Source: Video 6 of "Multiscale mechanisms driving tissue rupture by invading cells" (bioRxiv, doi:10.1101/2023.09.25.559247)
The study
The authors place spheroids of human ovarian adenocarcinoma cells (OVCA433) on a confluent monolayer of human mesothelial cells (ZT, from a benign pleural effusion) and film the co-culture, to study how the cell groups interact and what integrin adhesion and RhoA contractility contribute.

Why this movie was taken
It compares three mesothelia, side by side. Left: control, α5 integrin-GFP (ITGA5-GFP). Middle: ITGA5-GFP fused to dominant-negative RhoA (T19N), meant to block contractility at α5 integrin adhesions. Right: the same fusion plus exogenous fibronectin (FN1). In the paper these constructs replace knocked-down endogenous ITGA5. Red is fluorescence from the mesothelium; the caption does not name the red marker (E-cadherin-tdTomato in related movies, so unsure here). The grey inset at top left of each panel is a transmitted-light view labelled "Spheroid"; its scale relative to the red image is not stated. White arrowheads are author annotations. Spinning-disk confocal, one frame every 3 min, clock 0 to 297 min. Scale bar length not stated for the movie.

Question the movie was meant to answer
How do the mesothelial layer and the spheroid behave over time in each condition, and do the three conditions differ?

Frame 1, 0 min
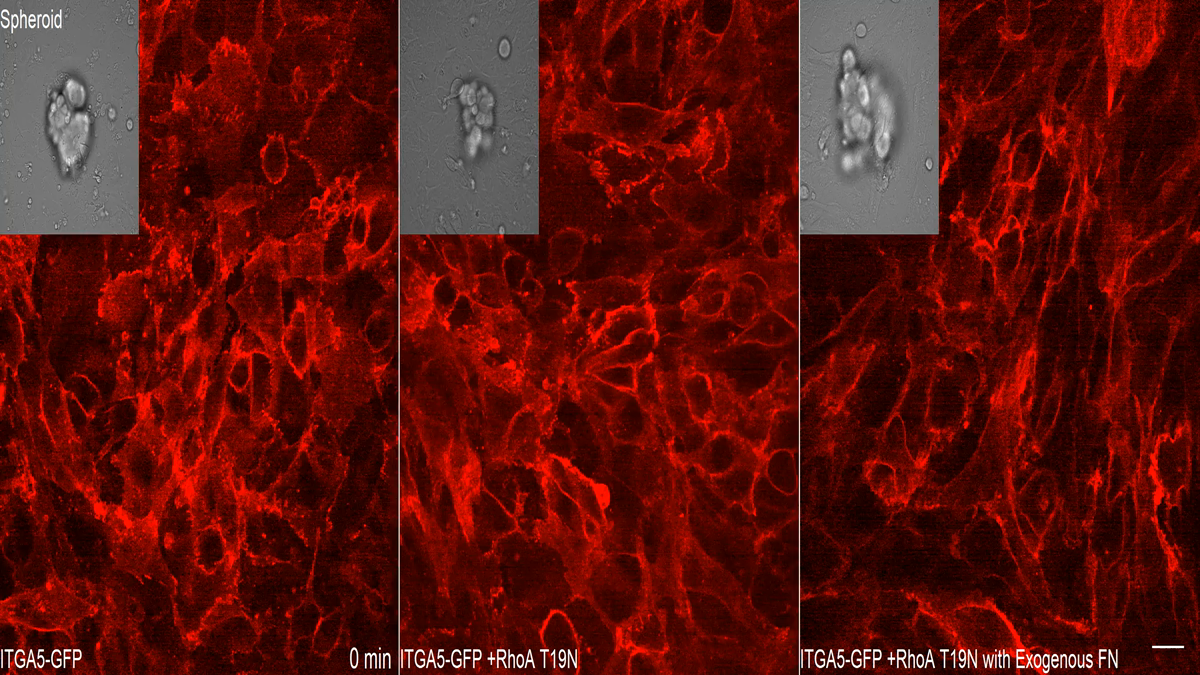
Mesothelial cells form the single-layered lining of the peritoneal cavity, the barrier that shed ovarian cancer spheroids meet before they can invade. From other work, α5β1 integrin ties such cells to fibronectin, and RhoA, through ROCK and myosin II, pulls on those adhesions; that tension also helps assemble fibronectin into fibrils. RhoA T19N traps the exchange factors that activate RhoA, so fusing it to α5 should weaken pulling mainly at these adhesions. Added fibronectin then probably asks whether any defect comes from missing matrix rather than missing force itself.

At the start, all three mesothelia are largely continuous. Their signal is most likely E-cadherin-tdTomato, the marker named for this same control layer in the companion Video 5, and it outlines closely packed, partly overlapping cells. The control layer is not perfectly sealed: narrow dark clefts, probably gaps, separate some neighbours, and some cells have ragged, punctate margins. T19N cells show many rounded or polygonal outlines, while many given fibronectin look long and run side by side. One frame cannot tell whether these differences come from the constructs or from local variation. The tumour cells are still rounded and clustered, with no obvious spreading. The inset appears to be the whole field reduced, which puts each spheroid over the middle of its imaged layer. The spheroids differ in size, and the one in the fibronectin condition extends out of focus.

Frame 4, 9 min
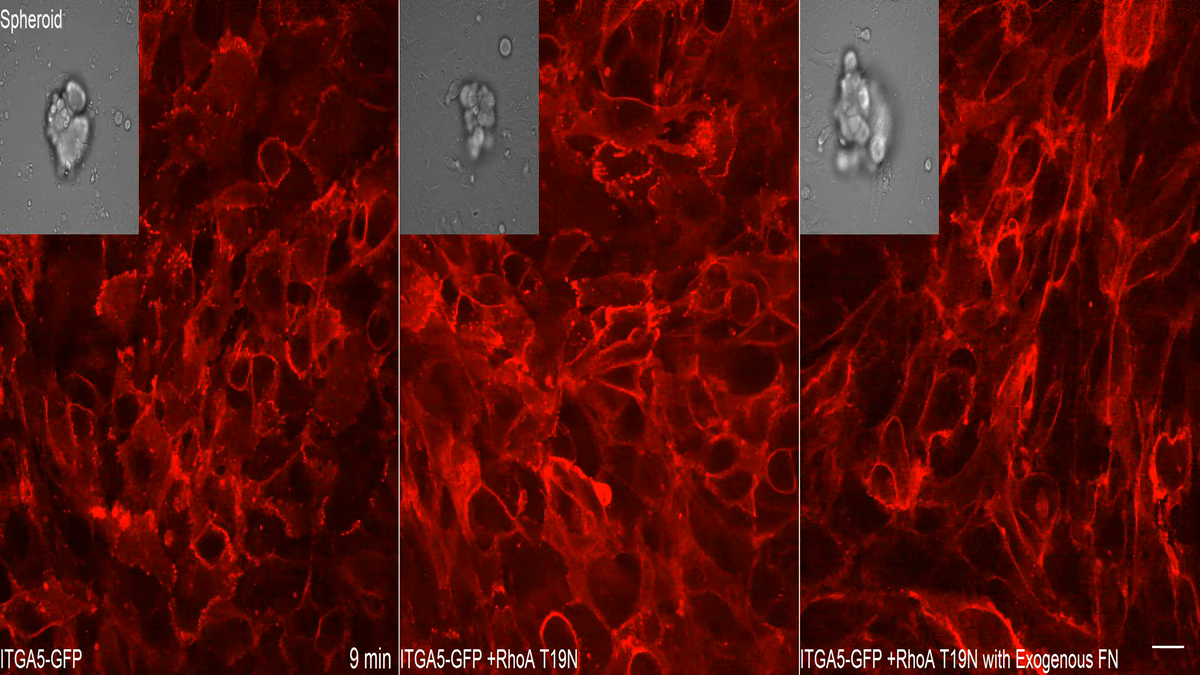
Over these nine minutes the mesothelial cells ruffle and adjust their edges but mostly keep their neighbours, so all three layers still act as standing sheets. In the control, the same cells hold their places while their scalloped, punctate margins shift slightly. The narrow cleft between neighbours persists without clearly widening, and a ring-like outline lower in the layer becomes more angular. Changes this small and fast suit local actin-driven protrusion and retraction, with no sign yet of coordinated pulling across the sheet. The control's drop in signal comes almost entirely in the first three minutes, along with less noise, so it more likely reflects focus or exposure than lost membrane marker.

The T19N cells also move their ragged edges, most visibly near the top of the layer, so blocking RhoA at α5 adhesions has not frozen their membranes. The elongated cells given fibronectin keep their alignment. All three spheroids remain compact, with no clear spreading, and no condition has yet separated from the others in behaviour.

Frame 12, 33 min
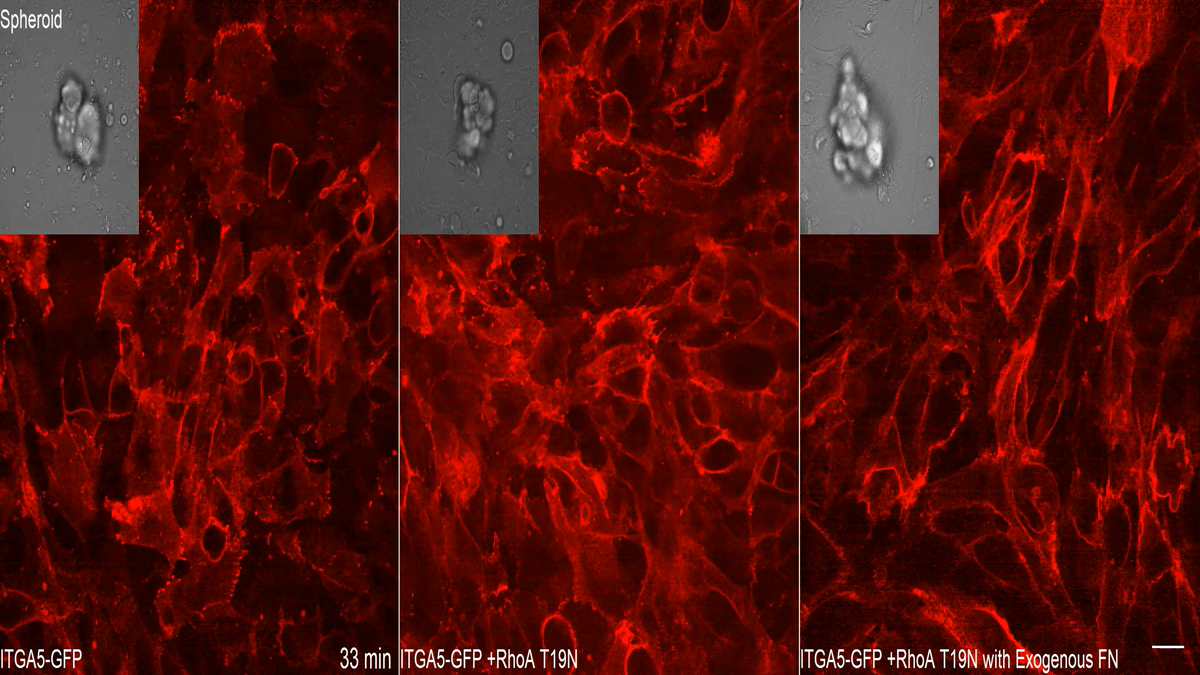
The mesothelial cells have now visibly changed shape and shifted against their neighbours, but none of the three layers has opened widely. In the control, a dark cleft beside a fan-shaped cell widens as the strongly labelled margin of its neighbour shifts away from it. Near the middle of the layer, cell edges draw out into long, parallel strands. This fits cells pulling on one another and on matrix, although crawling alone could do the same.

The T19N cells also remodel, though their layer as a whole rearranges more slowly than the control. Near the top of the layer, one cell narrows until a thin, beaded process remains, probably a retraction fibre, while a fan of elongated edges farther down gives way to a rounder cell with a spiky margin. Either other RhoA pools still drive contraction or Rac-driven protrusion dominates. With fibronectin, the elongated cells largely keep their shape and alignment.

The control spheroid becomes smoother and two-lobed and moves by about a tenth of the field width over the layer, so it is still weakly held. No spheroid has clearly spread, so these movements cannot yet be attributed to invasion.

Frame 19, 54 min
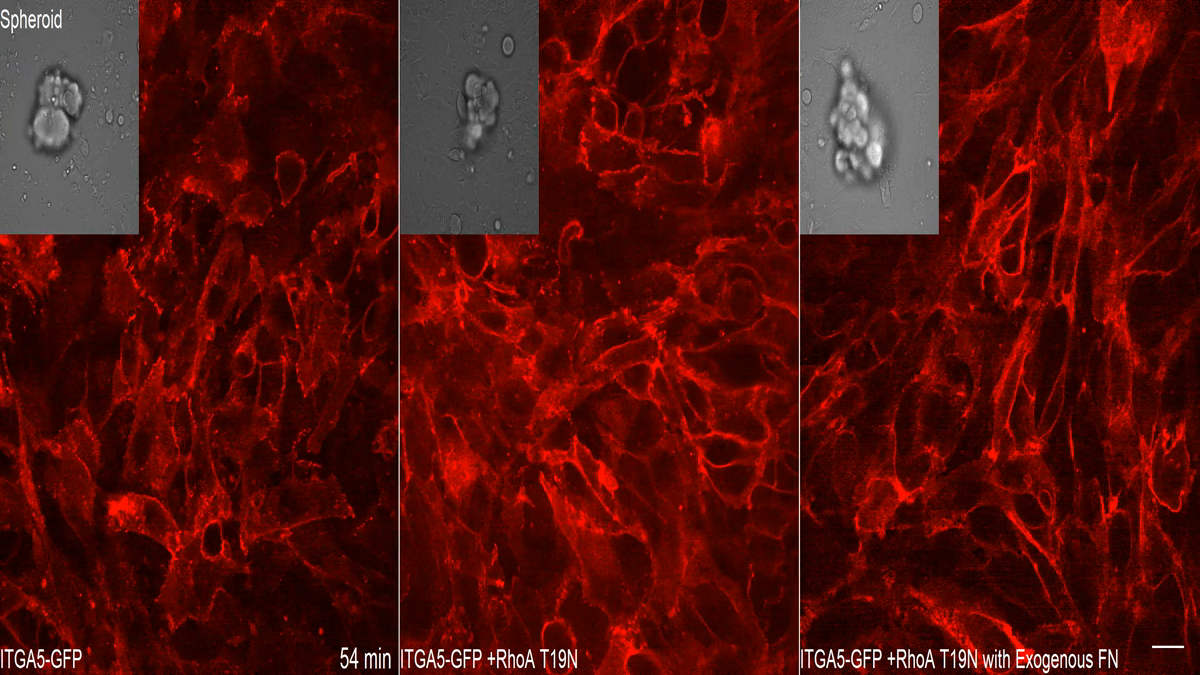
The mesothelial cells are elongating and sliding past one another in all three layers, with the control layer turning over fastest. In the control, mid-layer cells with broad, scalloped fronts narrow into tapered spindles, while a lower cell stretches one margin into a long edge. No wide opening forms, so these cells are probably crawling and intercalating rather than being cleared from beneath the spheroid.

The T19N cells rearrange more slowly but clearly. The cell that had rounded up with a spiky margin gives way to a long, oblique cell, so that rounding was transient. To its side, oval outlines collapse into branching, converging edges, and near the top a ring breaks up into smaller loops. α5-targeted RhoA block therefore does not stop remodelling, though the slower pace could reflect weaker pull at α5 adhesions or just this field. With fibronectin, most cells keep their alignment, though a scalloped outline smooths.

The control spheroid abruptly reorganises between 42 and 48 min, leaving a large round lobe; rolling or cell rearrangement could explain this. No spheroid clearly spreads.

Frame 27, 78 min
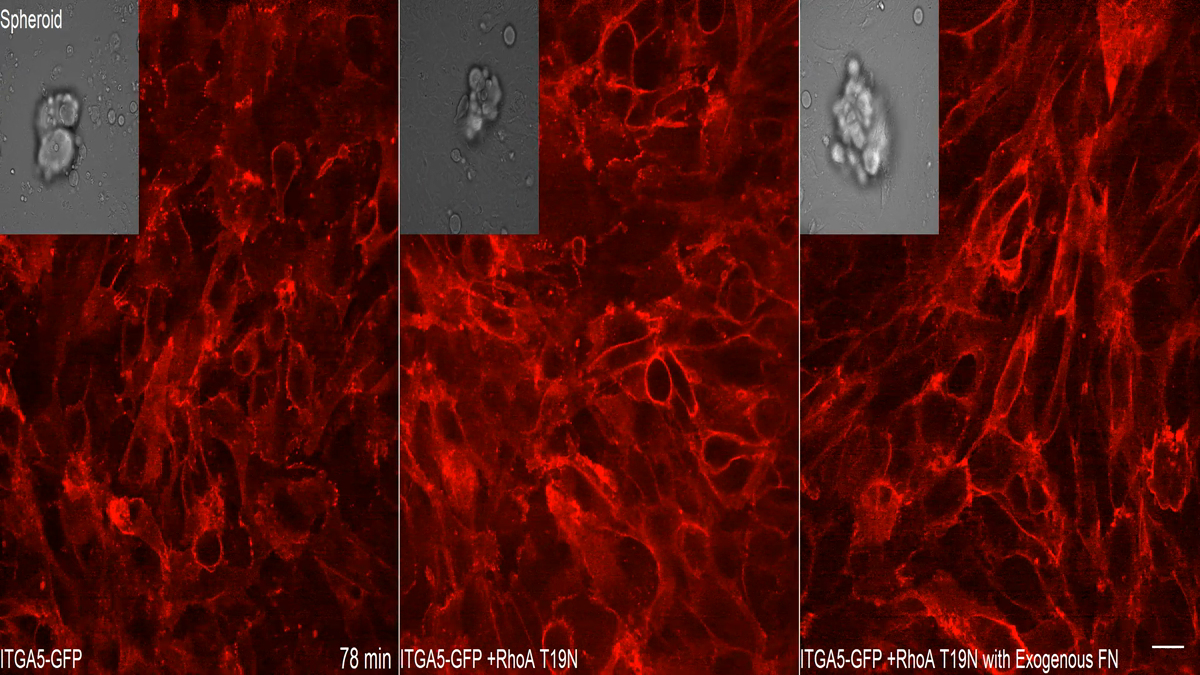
The mesothelial cells are still crawling and reshaping, and the control now shows clear retraction. Its lower cell, which had stretched out a long edge, holds its far tip for some 15 min, then draws in to a rounder outline with a ragged margin. Higher up, a scalloped margin withdraws and leaves thin, probably still-attached retraction fibres, while a nearby cell gathers diffuse membrane signal into a compact cluster. This pattern fits adhesions releasing under actomyosin pull, although force is not measured here.

The T19N cells gradually convert converging edges into smooth, closed ovals, and the curled process higher up shortens to a small loop. Weaker pull at α5 adhesions could favour such rounded outlines, but cells overlapping or sliding would look similar. With fibronectin, the long cells largely keep their alignment, though some cells lower in the layer round up.

The control spheroid shifts again, mostly after 69 min, into two lobes with a sharper waist, which suggests loose anchorage. No spheroid clearly spreads, and no layer opens widely.

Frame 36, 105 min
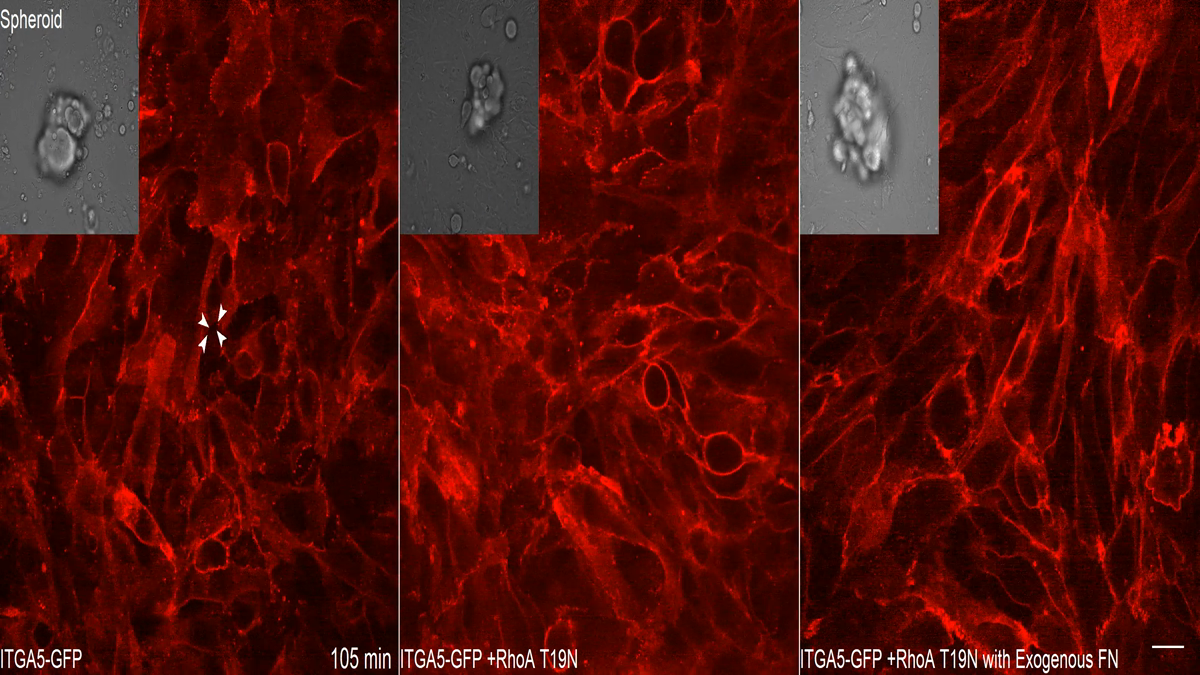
The control mesothelial cells now separate locally, and they do so beneath the spheroid. A dark arc first shows under a scalloped margin at about 84 to 87 min. A small dark gap then opens between a long cell and its rounder neighbour, becoming distinct by about 90 to 96 min, when the authors' arrowheads first mark this spot, and persisting to 105 min. Nearby, the compact membrane cluster noted earlier disperses as surrounding edges shift. With the inset mapped onto the same field, the gap lies under a rounded tumour cell in the spheroid's smaller lobe, so local pulling or pressing by that cell may help start it. Adhesion release under actomyosin tension is plausible, but force is not measured, and a thin, unlabelled cell could still cover the floor. Lower down, a rounded control cell re-extends into a spindle within about 10 min, so its rounding was reversible.

The T19N cells keep remodelling without a comparable new opening beneath their spheroid; one teardrop outline closes into a smooth ring joined to a long process. With fibronectin, the long cells stay aligned while a rounded cell tapers again. The spheroids remain compact.

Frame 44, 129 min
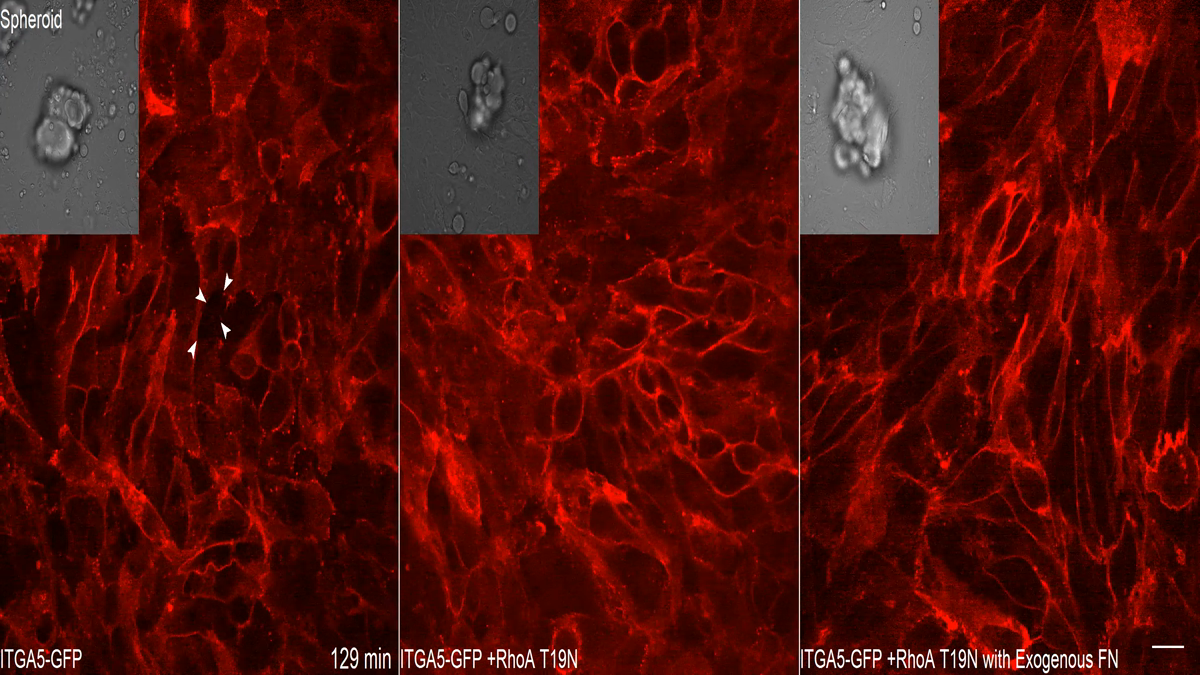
The control mesothelium is now opening progressively beneath the spheroid's smaller lobe. The small gap lengthens beside the long cell and, by about 117 min, merges with a dim area under its neighbour's scalloped margin. It is still widening at 129 min, when it lies almost wholly within the spheroid's outline, so this is a sustained separation rather than a brief flicker between crawling cells. The long cell keeps a thin, straight edge along the gap, and a broad cell beside it narrows into a spindle. Such narrowing with lost contact fits actomyosin tension exceeding local adhesion, although migration apart could do the same, and thin unlabelled membrane could still span part of the gap.

The T19N cells keep remodelling, more slowly than the control and without a comparable opening. Their smooth paired ovals break into a chain of smaller loops between 108 and 114 min, then into branching, polygonal outlines, so those rounded shapes were not a stable result of weak tension. With fibronectin, cells remain aligned and connected, with slower change. The spheroids stay compact, so the control gap grows under a tumour cell that has not visibly flattened.

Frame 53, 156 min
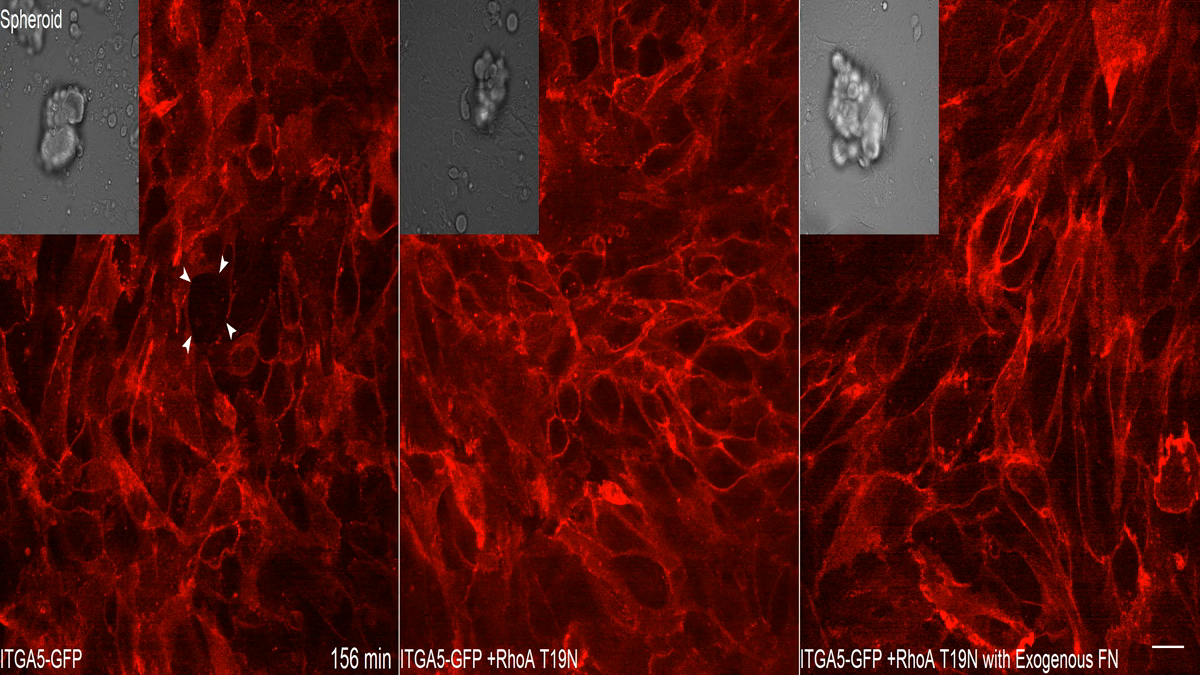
The control mesothelium's opening matures from an irregular cleft into a rounded hole. By about 144 min it is a dark oval with smooth, thin cell edges on both sides, and it persists to 156 min. A beaded edge now separates the oval from the dim area beneath the scalloped margin, so a neighbour has either advanced across part of the merged opening, or thin membrane already covered it. A smooth, rounded rim suggests tension along the bordering cells, probably from actomyosin, though crawling edges could also shape it. Just below, a polygonal cell narrows into a tapered spindle by 144 min, then shortens to a compact, ragged shape by 156 min.

The T19N cells still exchange outlines without an equally distinct, lasting hole: a closed oval forms mid-layer, then shrinks and breaks up by 156 min. With fibronectin, most cells keep their alignment and contacts. The control spheroid's lobes realign, and the oval hole sits under a single rounded tumour cell of similar size in the smaller lobe. That match suggests this cell is acting on the mesothelium below it by adhesion, pulling or pressing, which the movie does not distinguish. No tumour cell has visibly flattened yet.

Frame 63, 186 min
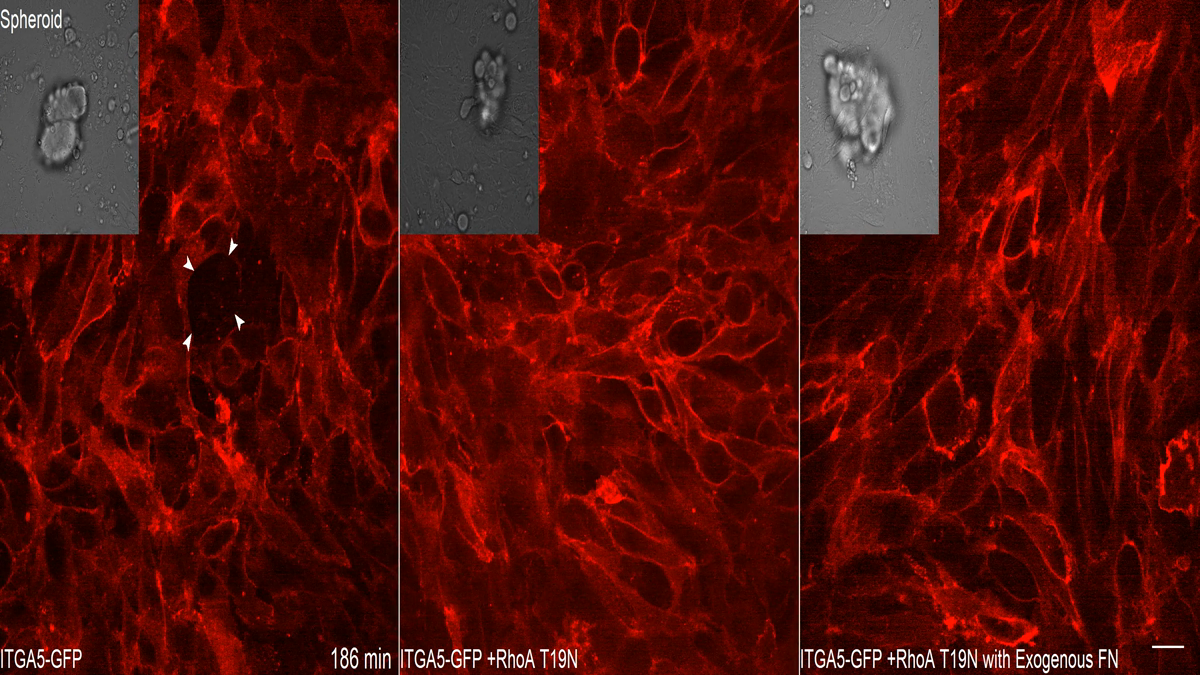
The control mesothelium's hole is now growing again, mainly on the side facing away from the long cell. The thin, beaded edge on that side breaks up by about 162 min, reforms as a faint arc by 171 min, then largely fades, so the dark area spreads past the arrowheads and beyond the edge of the tumour lobe above it. That edge was probably a thin protrusion that failed to close the gap. Scattered puncta left inside could be membrane shed during retraction. The opposite rim stays smooth and lengthens downward. A separate dark pocket opens along it from about 177 min, beside the compact, ragged cell, which draws out into a bright, tapered strand by 186 min. A long rim ending on such a cell suggests tension along the border, though crawling apart remains possible.

The T19N cells keep reshaping: the mid-layer small loops break up while a smooth, round outline appears nearby, more likely a cell than a hole. With fibronectin, one cell rounds into a beaded polygon, yet most stay aligned. That condition's spheroid broadens between 180 and 186 min, perhaps by rolling, without clear spreading.

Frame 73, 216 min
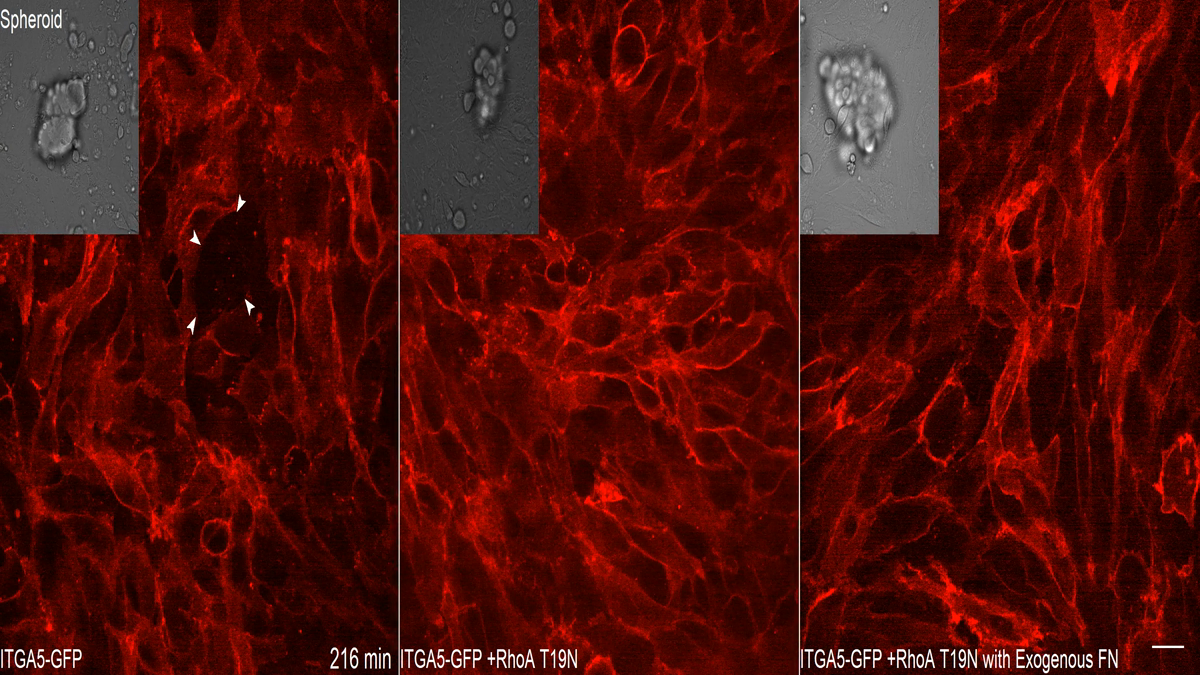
The control mesothelium's hole is now migrating and lengthening toward the upper layer more than simply widening, and its bordering cell is being thinned. The smooth rim persists and extends upward, while a slit opens behind it by about 201 min, leaving that cell as a narrow strip between two dark spaces. Below, the ragged, tapered cell withdraws by about 210 min, and the pocket it bordered enlarges. A neighbour still bridges the hole and this pocket. Smooth rims with a stretched strip between them fit tension along the bordering cells, probably actomyosin-driven. Crawling clearly contributes too, since a nearby cell pushes up a toothed front by about 207 min, then narrows.

The T19N cells' smooth, round outline gives way to branching edges by 216 min, without a comparable lasting hole. With fibronectin, a narrow dark crescent beside the beaded cell is clear from about 189 to 201 min, then narrows as that cell tapers, suggesting contacts there can largely reseal. No spheroid clearly spreads.

